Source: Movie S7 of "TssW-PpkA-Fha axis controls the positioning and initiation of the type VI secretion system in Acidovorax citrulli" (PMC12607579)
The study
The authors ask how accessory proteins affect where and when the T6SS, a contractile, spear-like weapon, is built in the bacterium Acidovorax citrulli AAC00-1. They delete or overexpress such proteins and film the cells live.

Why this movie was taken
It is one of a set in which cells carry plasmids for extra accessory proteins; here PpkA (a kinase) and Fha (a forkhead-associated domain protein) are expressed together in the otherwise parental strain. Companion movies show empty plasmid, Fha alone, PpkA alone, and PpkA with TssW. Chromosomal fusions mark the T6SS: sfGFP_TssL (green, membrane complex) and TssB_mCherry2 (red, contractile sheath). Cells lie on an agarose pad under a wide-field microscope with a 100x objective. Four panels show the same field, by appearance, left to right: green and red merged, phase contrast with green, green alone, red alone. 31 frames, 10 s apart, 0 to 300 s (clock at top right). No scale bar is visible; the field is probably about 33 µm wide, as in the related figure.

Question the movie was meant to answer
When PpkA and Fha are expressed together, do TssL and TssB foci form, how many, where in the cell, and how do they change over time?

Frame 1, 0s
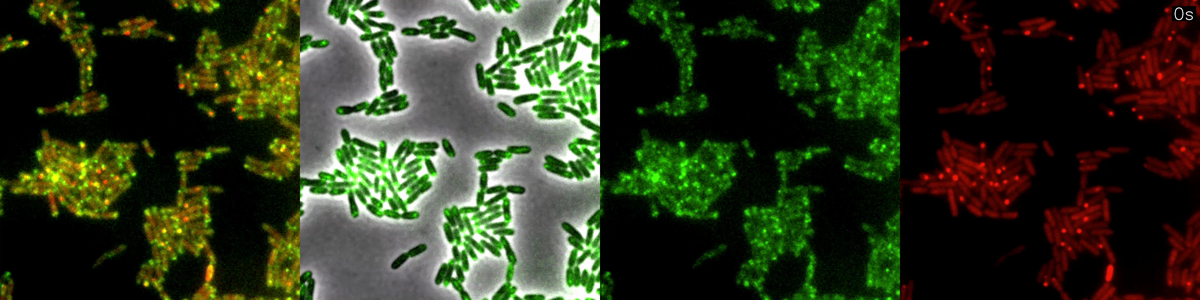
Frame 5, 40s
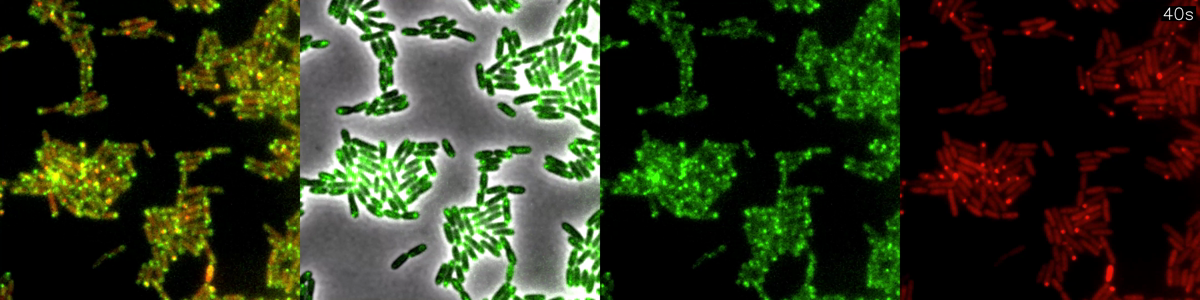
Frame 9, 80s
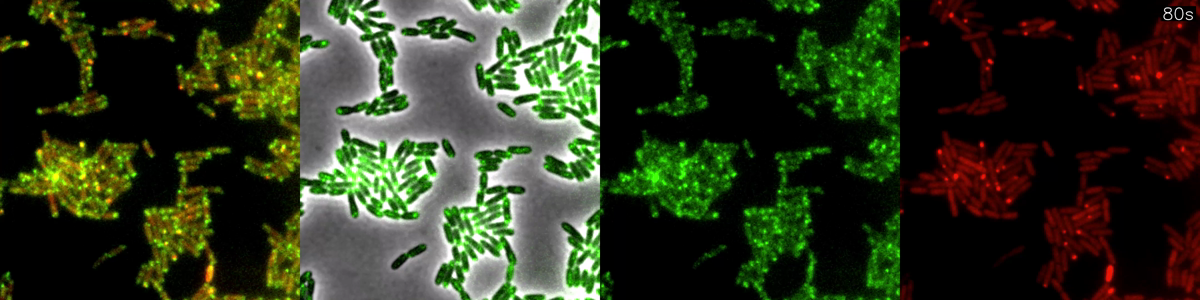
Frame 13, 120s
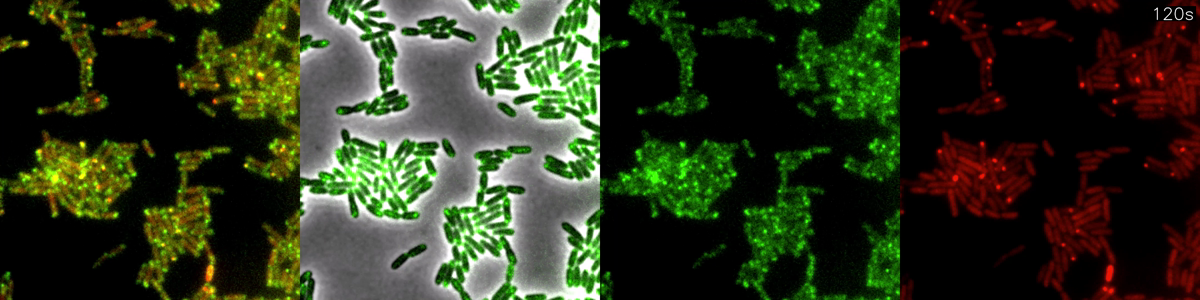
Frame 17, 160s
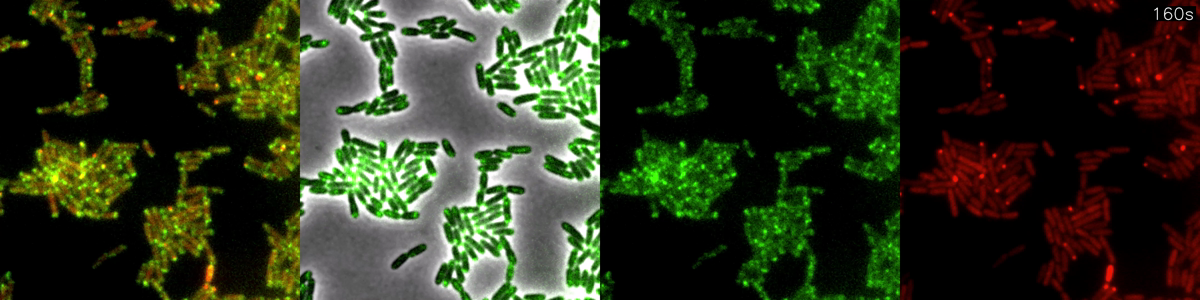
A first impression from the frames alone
Repeated TssB loss and rebuilding at one pole that keeps its TssL. TssB is lost by 20-40 s, back by 60 s, gone by 150-160 s, back by 180 s and lost again by 290-300 s, while polar TssL persists. The two completed assemblies have similar lifetimes and the gaps are only tens of seconds. This suggests a reusable site with a roughly regular cycle, though two cycles cannot establish a period. Whether the same membrane complex is reused is inferred.

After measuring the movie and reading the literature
One cell pole rebuilds its weapon twice
At one end of one bacterium the contractile part of a molecular spear comes apart and is rebuilt twice in five minutes while a patch of its membrane anchor protein stays in place, as is already known for this machine in other bacteria.

What is missing comes first. Whether one membrane complex serves every round cannot be tested in this file: it needs bleaching of polar TssL, and the TssL core is display-saturated for most of the movie. A regular cycle was tested and is not supported.

The observation holds, in one cell. At the pole of the isolated cell at the upper left, TssB drops to a dim cap at 20-50 s, is bright at 60-120 s, absent at 150-160 s, bright again at 180-250 s and absent by 290-300 s. The first loss is only partial. The cell body brightens in red as the pole dims (r = -0.94), which fits sheath protein moving between focus and cytoplasm and rules out a simple focus slip; total red nevertheless rises over the movie, so conservation is not shown. TssL is at the pole in all 31 frames, and its unsaturated rim changes by only 3% between states, within scatter.

Rebuilding on a pole that keeps TssL is therefore supported here. The rhythm is not: the two completed runs last 80 and 110 s, or 70 and 80 s with another cut-off; pooled gaps and dwells scatter widely; five of six tests find no likeness between dwells at one site. The TssB focus jumps about 4 pixels within the third run, so several neighbouring complexes, or a wandering contracted sheath, remain possible.

It is also ordinary. At least one rebuild occurs at 31/59 bright sites with empty plasmid, 12/22 in WT, 5/21 without TssW, 12/34 with PpkA, 19/42 with PpkA and TssW, and 11/39 here; displaced spots give 2-16%. Two rebuilds, as in the target, are rare: 1/39 here. Co-expression of PpkA and Fha is thus not needed for rebuilding. TssL does dim somewhat when TssB is gone in WT (off/on 0.79) and delta-tssW, so steady TssL is not universal. Preference for a just-used site over an idle TssL neighbour depends on threshold and is absent in this movie.

The source paper names an assembly-contraction cycle and plots persistence in two strains. Fig 6B shows this very field as a still, and the supplementary figures I opened add no time course. I found no mention of same-site rebuilding. Elsewhere it is in print: sheaths polymerize repeatedly from static TssM and TssL foci, and P. aeruginosa TssB makes several rounds at one site. The finding is real and known in kind.

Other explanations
(1) Neighbouring membrane complexes within one blurred polar patch take turns (about 40%). For: mean TssB minus TssL offset goes (1.9,-0.1), (1.5,0.4), (0.2,0.1) px over the three runs; in the third run the focus jumps about 4 px between 200 and 210 s. Against: the third run alone scatters by 1.1 px in x, close to the 1.3 px shift from run two to three, so it is undecided. (2) Drift of a contracted sheath, or an unseen turnover within the third run, could explain that jump; if turnover, the cycle is shorter than the reader counted. (3) Focus, bleaching or display artefact (under 2%): body red rises as the pole dims and the field mean falls smoothly from 24.9 to 22.0. (4) TssL lost and rebuilt each round (about 5%): no drop in the unsaturated rim, but fast exchange or changes in the saturated core would be missed. (5) Chance recurrence or a neighbour's focus: unlikely in this isolated cell; in crowded movies it could supply part of the rebuild counts (2-16% at displaced spots).

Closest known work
Nearest: PMC4632598 (review, opened): sfGFP fusions of TssM and TssL form one or two static, stable foci and the T6SS sheath polymerizes from these complexes repeatedly. Same claim; what is left is organism and genotype. PMC6657622 (opened): P. aeruginosa H1-T6SS shows several rounds of TssB assembly-contraction at one site, lifetime about 140 s; TssL not followed. PMC4604203 (opened): EAEC TssF/TssK clusters are stable and stay with the sheath through elongation, contraction and disassembly. PMC6450956 (opened): nothing on same-site rounds in passages returned. PMC5481754 (opened, a check, no passage matched; abstract): Francisella T6SS starts at poles. Left as new: only an A. citrulli example with timing.

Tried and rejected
First script failed. The low-threshold tracker found 463 tracks in Fha, which has almost no sheaths, so it was discarded; its result for empty and WT went against site preference. The stricter tracker finds 3 tracks in Fha but bridges the target's first, incomplete gap, so it misses one known rebuild. The relative-threshold trace recovers both target rebuilds and none in Fha. A local control and four thresholds removed the claim I first made that just-vacated sites are favoured in every condition. A first crop of Fig 6 missed the panel and was redone. Corrected from my first version: target gaps, number of paired tests, and the omitted contrary TssL results. Movie S2 was not opened.

